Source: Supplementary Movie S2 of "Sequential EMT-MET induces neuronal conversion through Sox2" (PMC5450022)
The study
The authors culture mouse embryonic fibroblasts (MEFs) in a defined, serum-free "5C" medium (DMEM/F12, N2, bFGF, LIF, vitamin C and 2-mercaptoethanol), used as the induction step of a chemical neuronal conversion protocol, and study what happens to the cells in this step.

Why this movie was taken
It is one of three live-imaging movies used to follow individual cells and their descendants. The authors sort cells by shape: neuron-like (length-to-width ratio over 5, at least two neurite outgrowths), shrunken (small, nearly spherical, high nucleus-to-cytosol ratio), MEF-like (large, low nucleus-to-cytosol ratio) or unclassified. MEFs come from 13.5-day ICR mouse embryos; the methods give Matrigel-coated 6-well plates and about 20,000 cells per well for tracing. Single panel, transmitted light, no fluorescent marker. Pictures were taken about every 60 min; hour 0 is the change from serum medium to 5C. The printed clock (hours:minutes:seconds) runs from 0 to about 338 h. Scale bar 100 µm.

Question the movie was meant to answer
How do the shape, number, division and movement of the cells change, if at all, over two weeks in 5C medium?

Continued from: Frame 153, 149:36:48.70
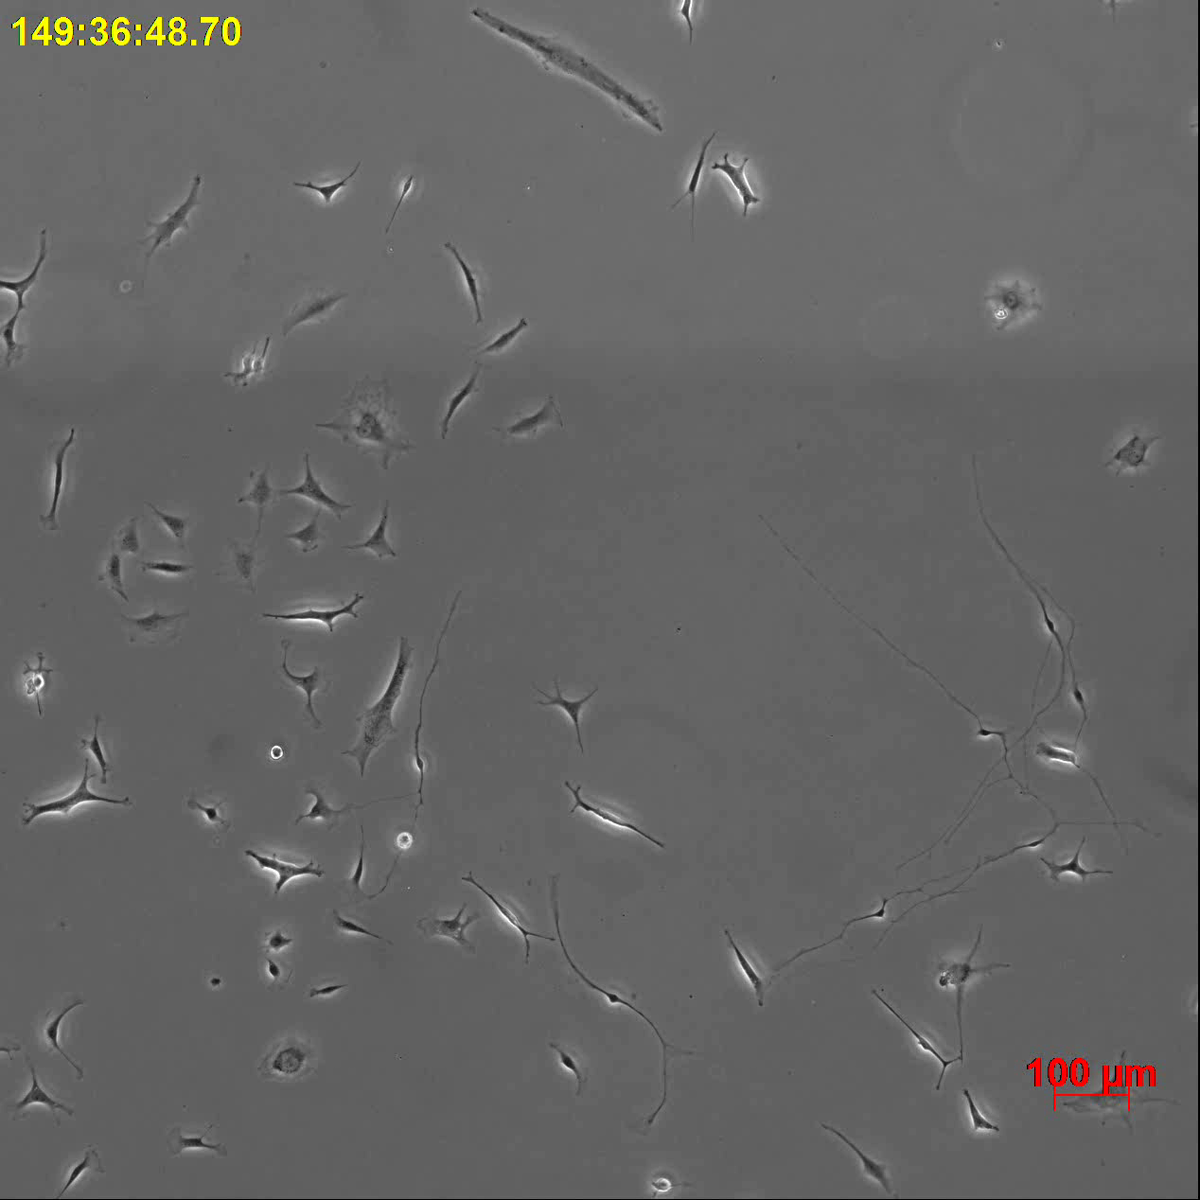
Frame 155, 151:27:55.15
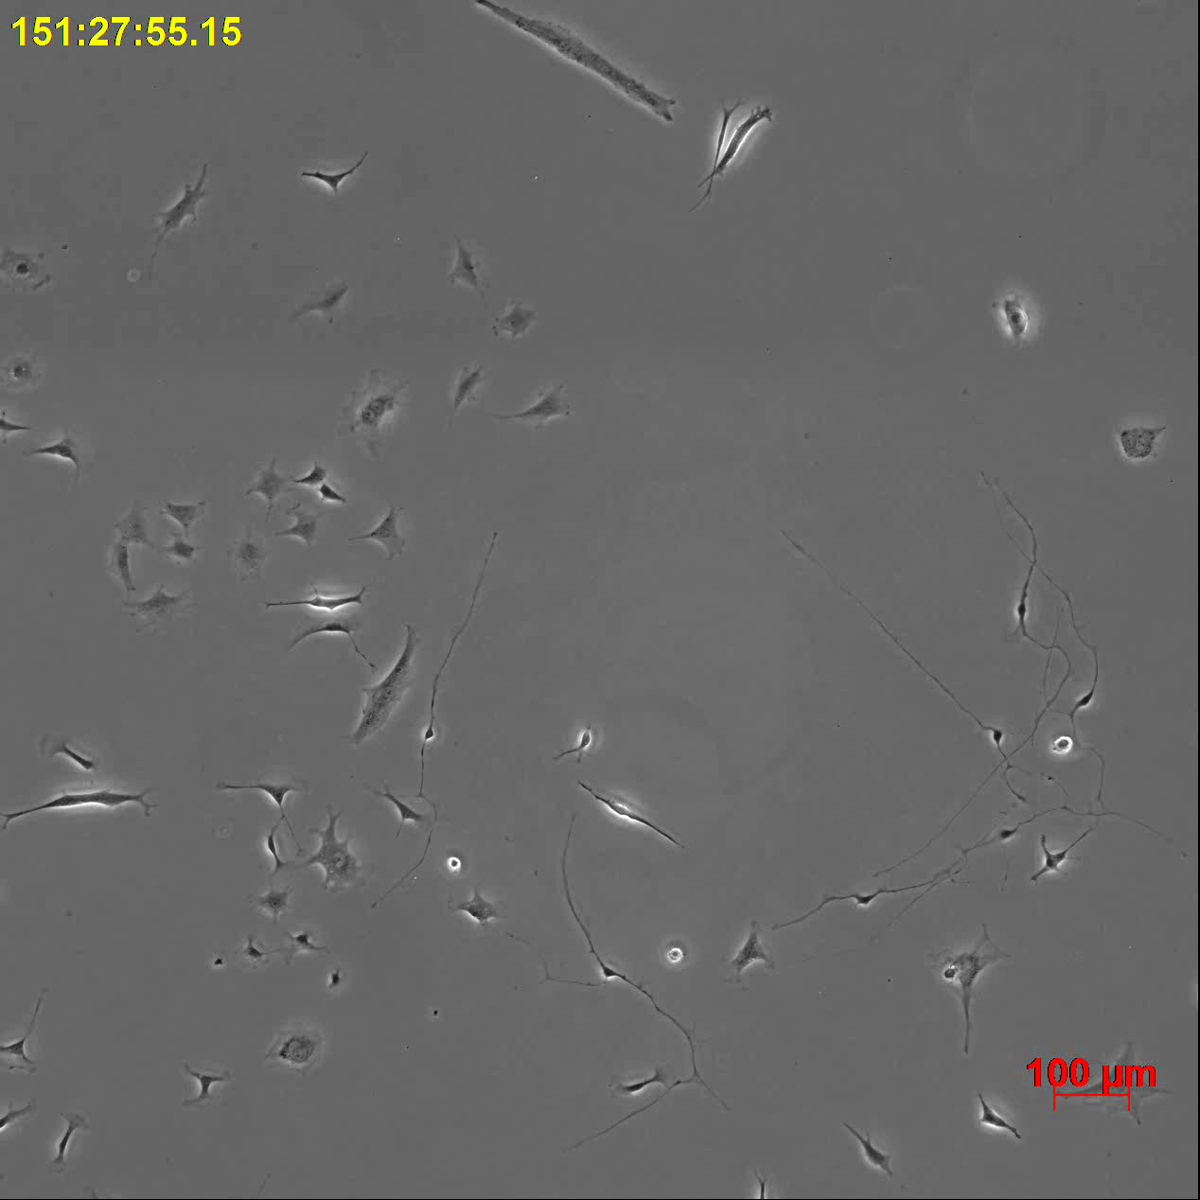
The fibroblasts go through a second abrupt, reversible contraction, which supports the same reading of the 101 h episode. At 150:28 about a dozen cells are round, against about five before, and by 151:28 most have spread again. One spindle below centre rounds up, then re-spreads as a triangle within an hour. The irregular clock step, about two days after the first episode, suggests a medium change that briefly raised actomyosin contraction or loosened adhesions. A few cells disappear, including the spindle beside the lower-right stellate cell, so some probably detached.

The slender cells keep their long processes throughout, as expected if microtubules support the shafts. They still remodel: the lower cell, near mid-field, gains a side branch from its body, and its far end re-forks.

In the left patch, one triangular cell becomes two small adjacent cells in the last hour, probably a division, though cleavage is not seen. Attached numbers stay near 60–65.

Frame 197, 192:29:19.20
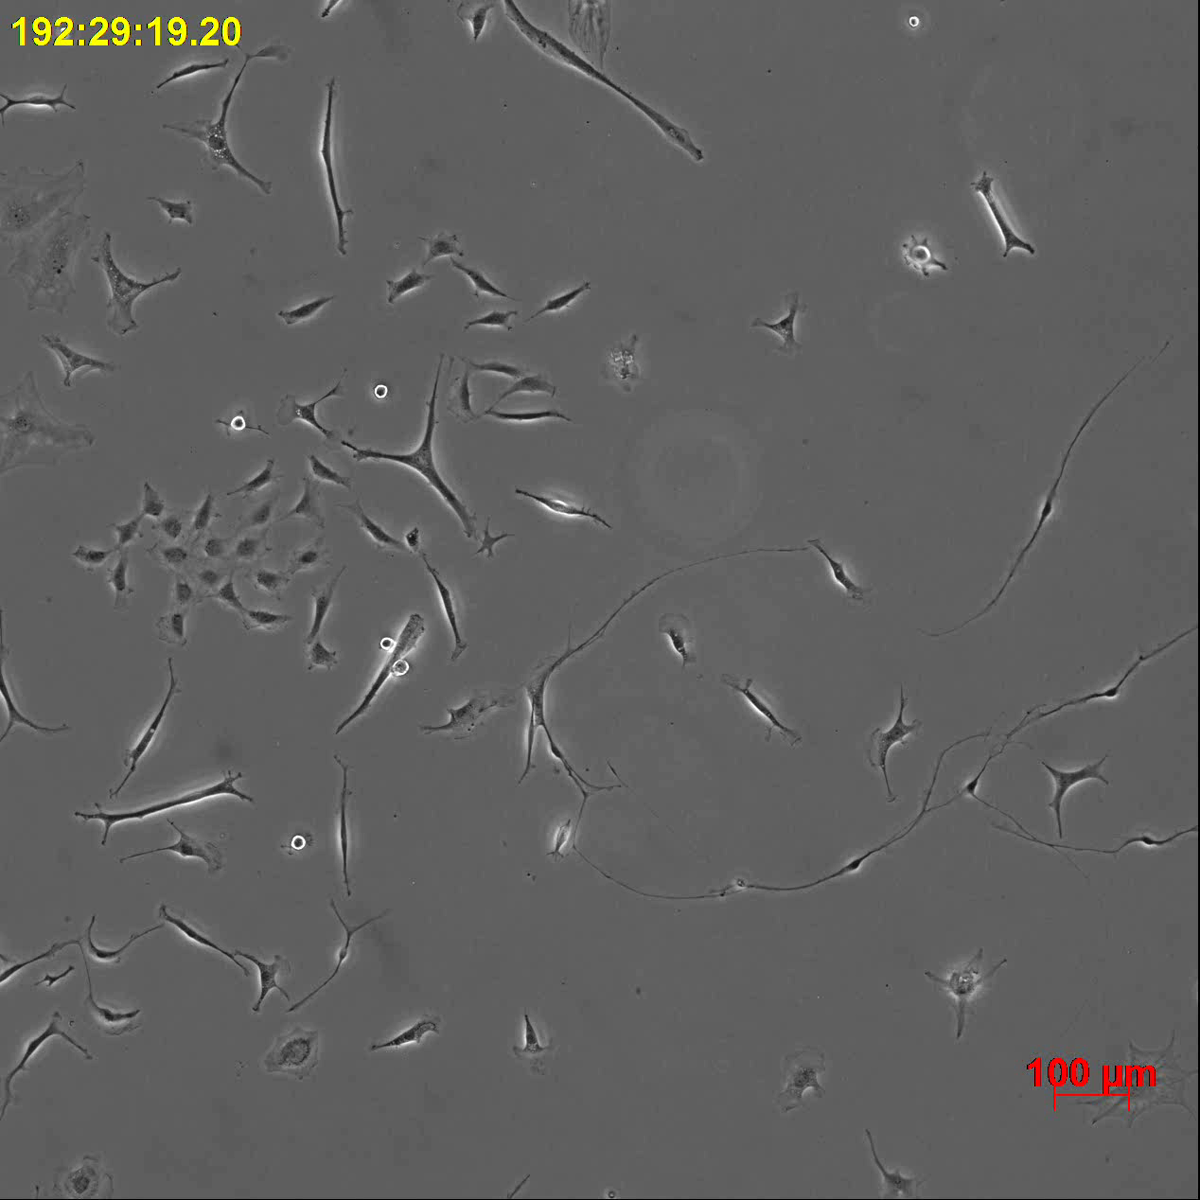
The small cells at left are building a local colony, which strengthens the case for division in 5C. The patch roughly doubles over 41 h, from about 11 to more than 20 cells; after loosening near 172 h, its cells become compact and polygonal by 192 h, mostly still separated by gaps. Their small bodies suggest division under bFGF and insulin without much growth, approaching the authors' shrunken class. "Fibroblast-like" now seems too specific: they could be shrinking fibroblasts or a progenitor from the embryo preparation. Field-wide, attached cells reach about 90, partly through edge traffic. Very broad cells at upper left show that 5C still permits MEF-like spreading.

The slender cells show no comparable multiplication; instead they reorganise. By 185–192 h several bodies lie along a shared tract roughly 1 mm long, probably through adhesion and guidance along neighbours' processes. One bipolar cell separates from it. The lower-left pair can no longer be followed reliably, so I cannot claim it persists.

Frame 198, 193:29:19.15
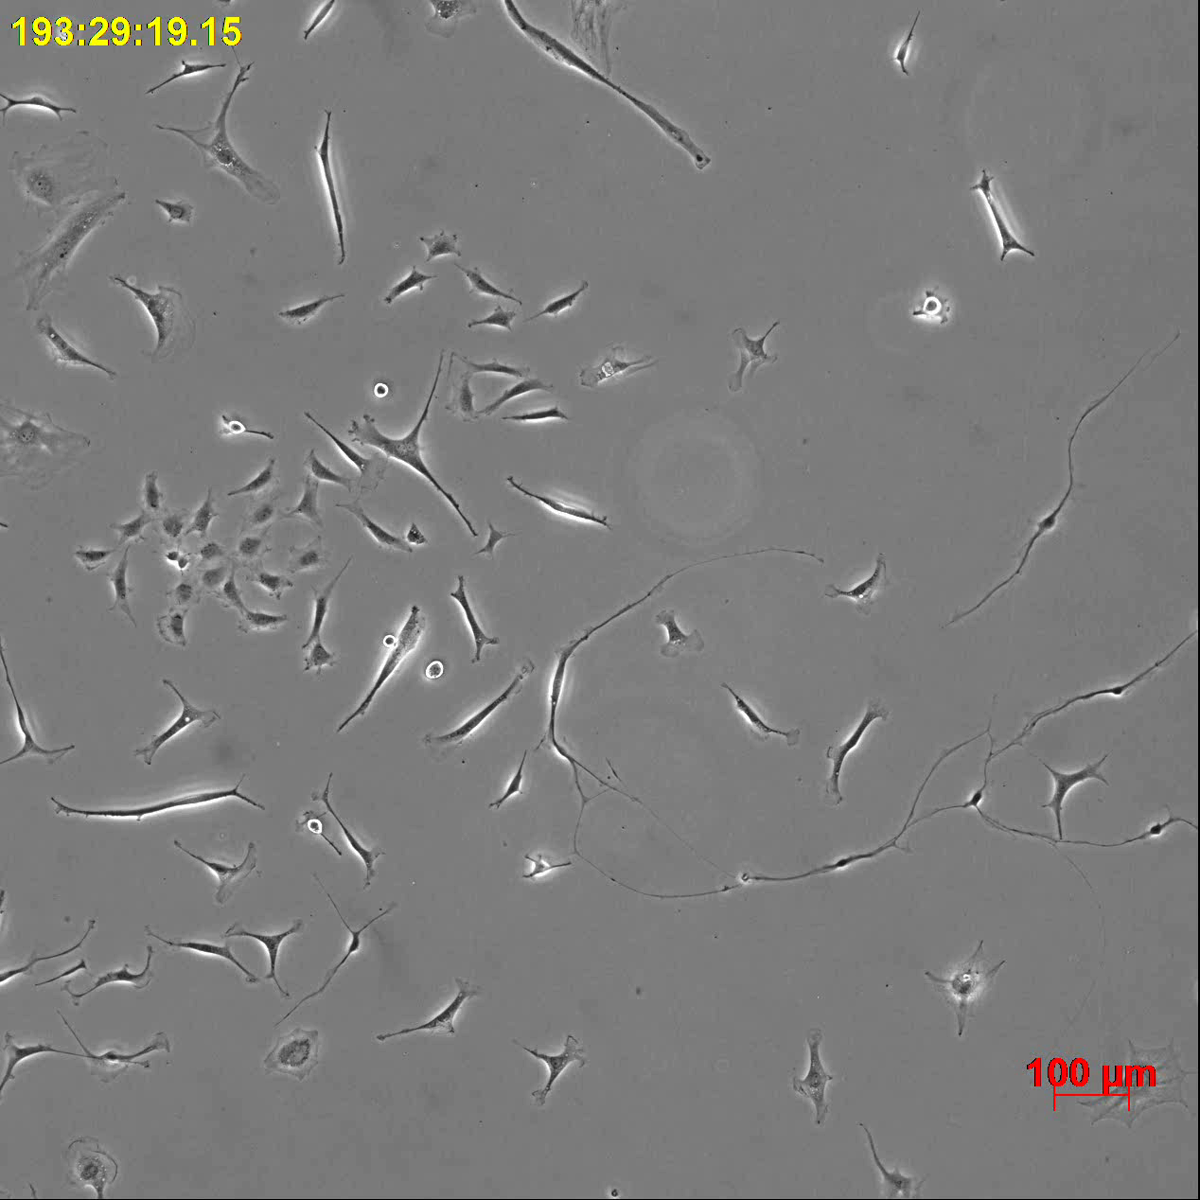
The small cells in the left colony give another direct sign that they are still dividing. Inside the patch, one flat polygonal cell is replaced within an hour by two tiny, compact, phase-bright bodies pressed together, while its neighbours stay flat and hold their places. Mitotic rounding and cytokinesis fit this timing, and the paired form suggests daughters not yet re-spread. Apoptotic fragmentation could look similar, so the test is whether both flatten into living cells. If so, the colony grows by division in place, probably driven by bFGF and insulin.

The fibroblasts around it repolarise much faster: a ragged cell below the colony becomes a smooth spindle, and the three-armed cell broadens one arm into a lamella. The slender cells keep their shared tract. The mid-field one narrows its body and loses one short leg, while the separated bipolar cell shifts only slightly and bends its process, so shape changes there outpace net movement.

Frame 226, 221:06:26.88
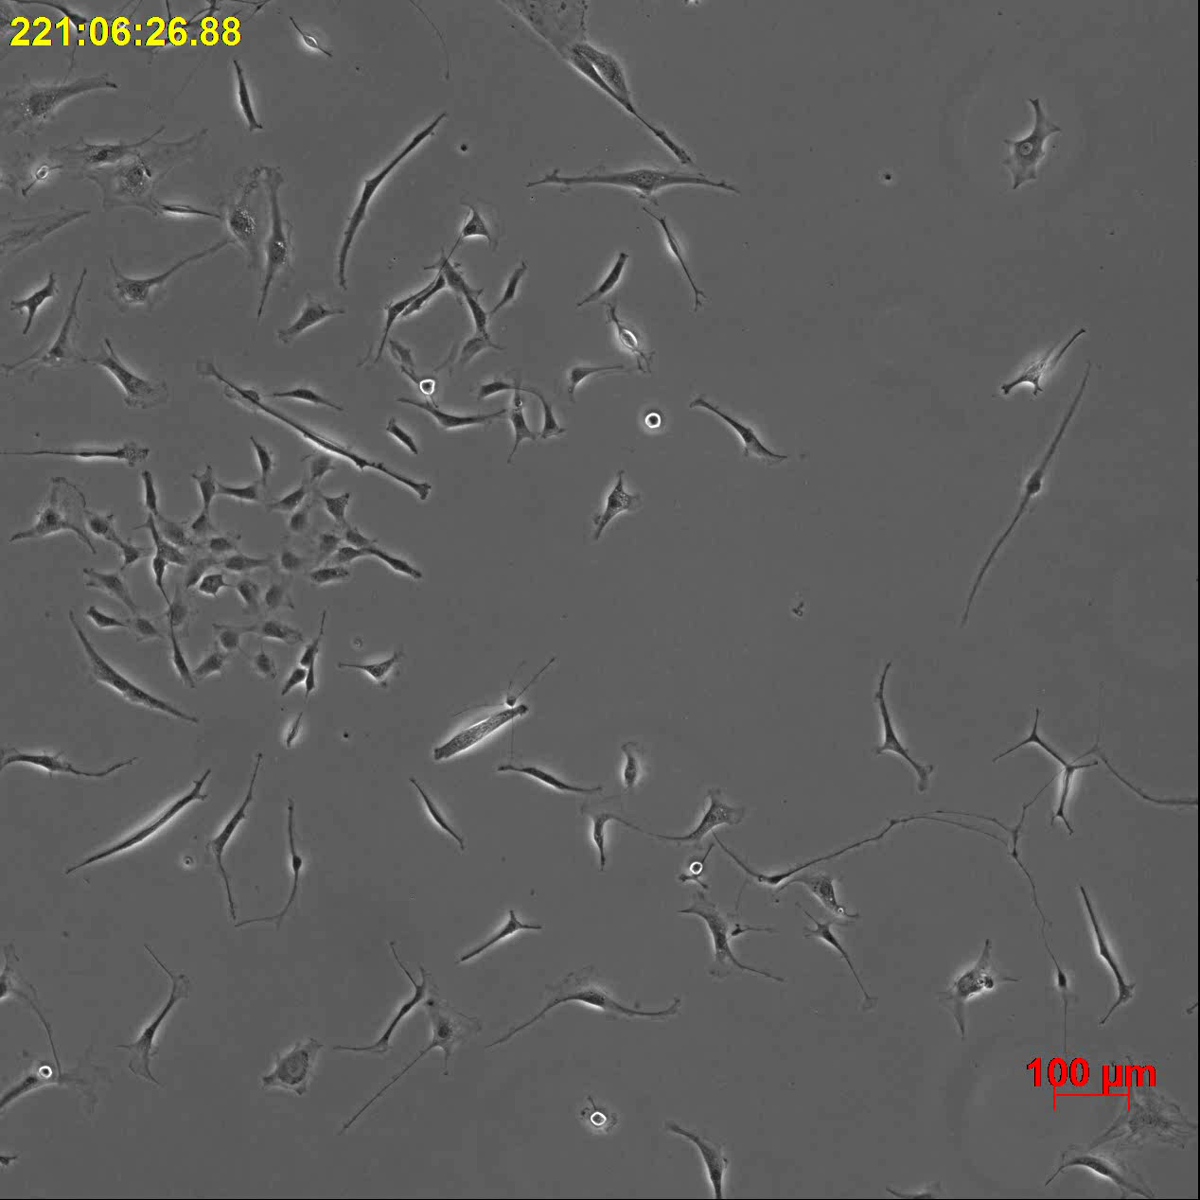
The left colony keeps filling in by division, growing from more than 20 cells to roughly 35 to 40 small, flat polygonal cells, many now touching. The compact pair at 193 h has flattened within the next hour and leaves no debris, so it was mitotic rather than apoptotic. In that same hour a margin cell becomes two end-to-end cells that then separate, and further bright pairs appear inside the patch at 209 h. A few spindles at the margin may be immigrants.

The fibroblasts go through a third abrupt contraction: at 197.4 h, just after a clock step, about a dozen cells outside the colony are round, and most have re-spread an hour later. It follows the second episode by about 47 h, which fits a medium change every two days. The colony cells stay flat through it.

The slender cells are losing their shared arrangement. The mid-field cell's thick process goes at the same contraction, and I can no longer identify the cell. The tract persists but shortens and thins, and one small body now lies below it, probably after migrating along a process. The separated bipolar cell keeps its form near its site, so these shafts outlast their network.

The large three-armed cell narrows into a spindle and probably crawls to the left edge by 212 h, still fibroblast-like.

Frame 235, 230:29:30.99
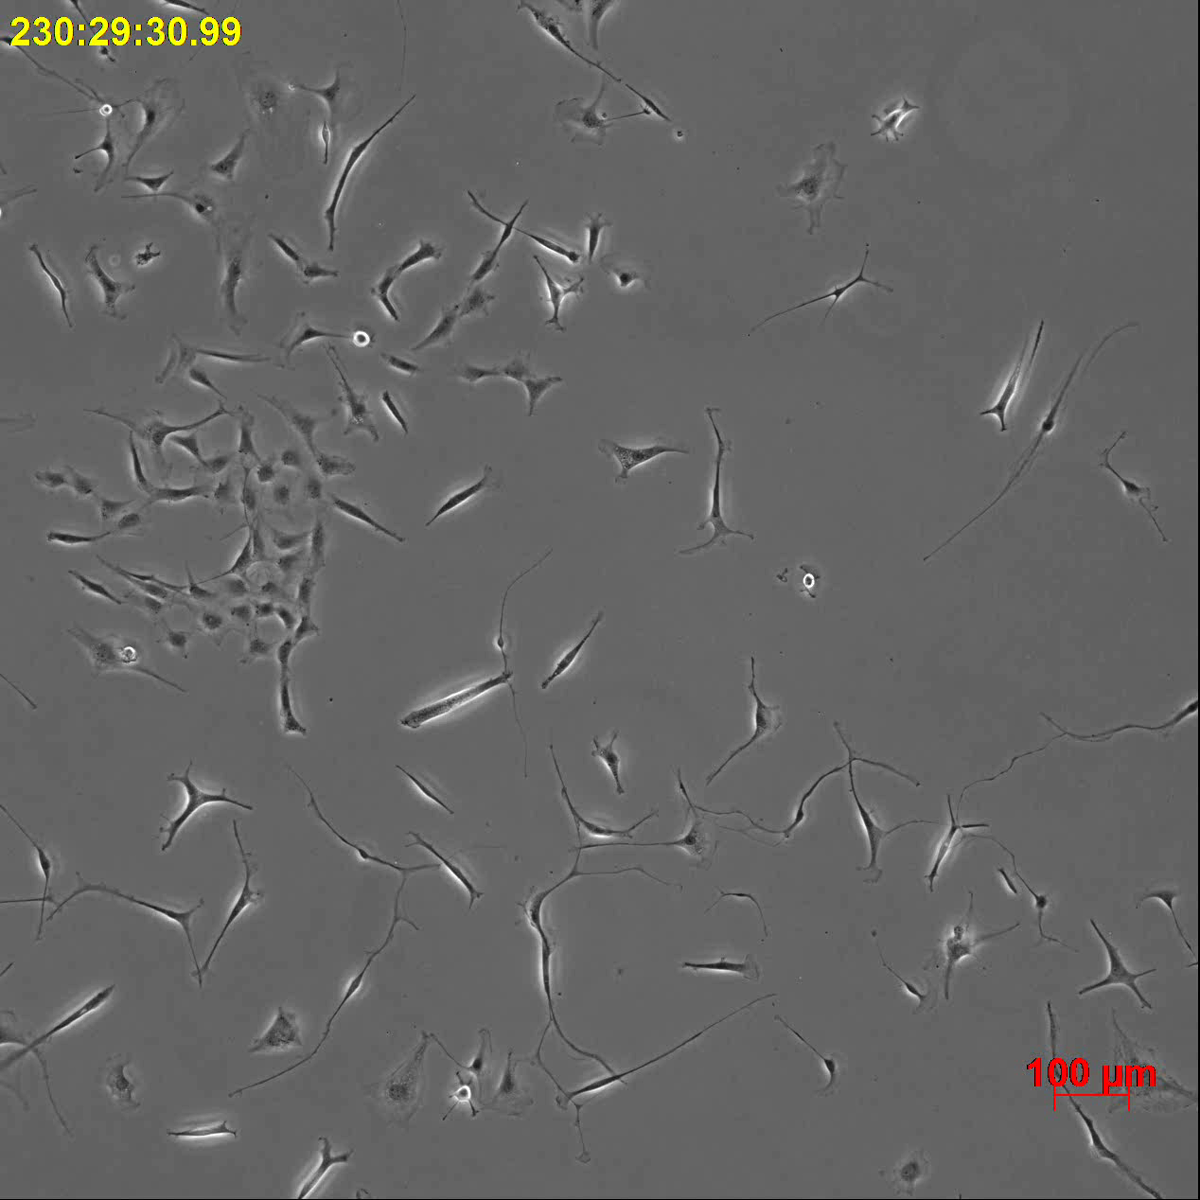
A small-bodied slender cell beside the stationary thick spindle is elaborating processes. From a short process at 221 h it reaches passing cells between about 224 and 228 h, then spans roughly 300 µm with two thin processes by 230 h. The body barely moves while its neighbours come and go, so this is probably active, microtubule-supported outgrowth with transient adhesion; a dragged tail is less likely for most of the length, though a departing neighbour may have stretched the upper process.

The shared tract was not simply being lost, as I suggested: by 226–227 h it reconnects toward the right edge, then loosens again. Long processes also now run through the lower half, from migrating slender cells or elongating spindles; hourly frames cannot separate these. The separated bipolar cell persists, while its fibroblast-like companion repeatedly reshapes.

The left colony holds about 40–50 cells, so any gain is modest. A dark, long-armed cell crosses it around 226–228 h without scattering its residents, suggesting that motile cells can join without having been born there.

